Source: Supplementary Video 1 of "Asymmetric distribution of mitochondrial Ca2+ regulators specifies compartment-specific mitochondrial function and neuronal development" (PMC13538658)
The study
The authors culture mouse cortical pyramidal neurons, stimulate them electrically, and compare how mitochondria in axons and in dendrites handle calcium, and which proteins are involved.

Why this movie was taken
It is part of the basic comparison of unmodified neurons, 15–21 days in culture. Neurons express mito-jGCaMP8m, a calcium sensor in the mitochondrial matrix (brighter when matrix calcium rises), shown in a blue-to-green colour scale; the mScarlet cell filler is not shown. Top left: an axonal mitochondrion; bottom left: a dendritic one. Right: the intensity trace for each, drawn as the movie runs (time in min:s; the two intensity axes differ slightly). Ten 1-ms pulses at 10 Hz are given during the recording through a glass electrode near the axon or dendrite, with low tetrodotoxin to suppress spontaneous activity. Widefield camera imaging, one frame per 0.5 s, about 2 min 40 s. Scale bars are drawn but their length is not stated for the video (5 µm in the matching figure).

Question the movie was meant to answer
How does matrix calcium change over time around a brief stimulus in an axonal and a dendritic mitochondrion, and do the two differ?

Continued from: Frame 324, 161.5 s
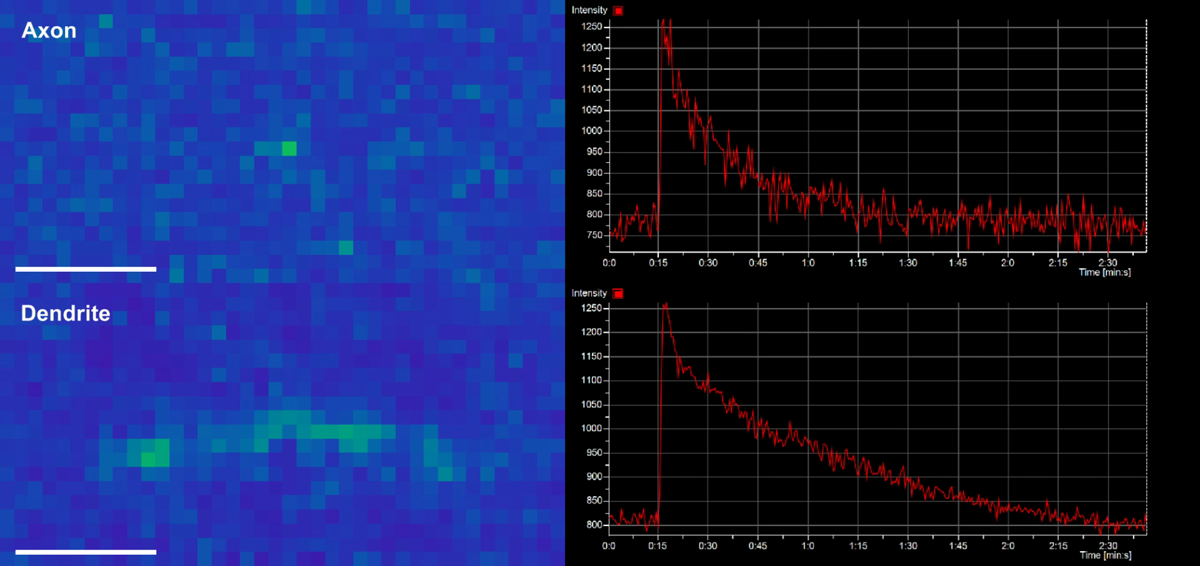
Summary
Mitochondria in both compartments took up calcium during brief stimulation and then slowly released it, the dendritic one more slowly. At rest (0–15 s), mito-jGCaMP8m was dim in the compact axonal mitochondrion and in the long dendritic one, which has a lasting dim gap and may be two neighbours. The pulses are marked at 15.0–15.5 s; both signals began rising by 15.5 s and were full by about 17 s. The dendritic matrix filled from one end, the rest following about half a second later. From other work, spikes open voltage-gated channels and calcium enters the matrix through MCU, whose activity MICU proteins raise (PMC8437439). Uptake soon gave way to net efflux, slowed by phosphate buffering. The axonal matrix lost half its rise in about 12–16 s, paused slightly above rest from about 55 to 75 s, then stayed at baseline. The dendritic matrix fell quickly until about 21 s, then slowly, reaching half its rise after 24–27 s and the resting range at about 120–137 s. Its whole length cleared together. Neither mitochondrion showed a second uptake event. Lingering matrix calcium could prolong dehydrogenase activity and ATP supply, which were not measured.

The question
In this pair, matrix calcium rises within one or two seconds in both compartments, but stays high about twice as long in the dendrite. The movie answers the time-course part clearly: the 38.5 s and 72.0 s frames show the axonal signal well ahead in its return, and the 133.5 s and 161.5 s frames show both recovered. It answers the comparison only partly. One mitochondrion per compartment cannot establish a general rule; control cells in the study's NCLX videos point the same way but less strongly, with half-decays of about 21 s (axon) and 30 s (dendrite). The axonal peak may be slightly cut off, and 0.5 s sampling cannot order the two compartments, so uptake size and speed cannot be ranked. The mechanism is not shown here. The same study reports that NCLX knockdown delays release in axonal but not dendritic mitochondria, so the exit routes may differ. Its single example traces do not prove this: the dendritic knockdown example also decayed more slowly than its control.

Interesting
First, the dendritic decay has two phases, with a break near 21 s. Early redistribution or buffering may give way to rate-limited efflux, or cytosolic calcium may linger. Pyramidal somata also show two-phase decay after strong firing (PMC8906805). I am confident of the break, but not its cause. Simultaneous cytosolic calcium imaging and block of other exporters besides NCLX, with matrix pH as a control, would help.

Second, the dendritic mitochondrion loaded from one end: that end had risen by over a third at 15.5 s while the rest stayed near baseline, and all was full by 17 s. Confidence in the order is high for this one response, because it far exceeds the resting noise. Local ER release is a candidate, since CPA abolished a dendritic second response in a companion video, but uneven entry or electrode position could do the same. The dim gap is not where timing changes. Faster imaging with the electrode moved to the other end, then with CPA, would separate these.

Third, the axonal signal paused about an eighth of its rise above rest before settling near 75 s. Efflux may briefly have balanced residual entry, but drift is equally possible. Averaging many axons, with unstimulated controls and acute MCU block after the pulses, would test it.

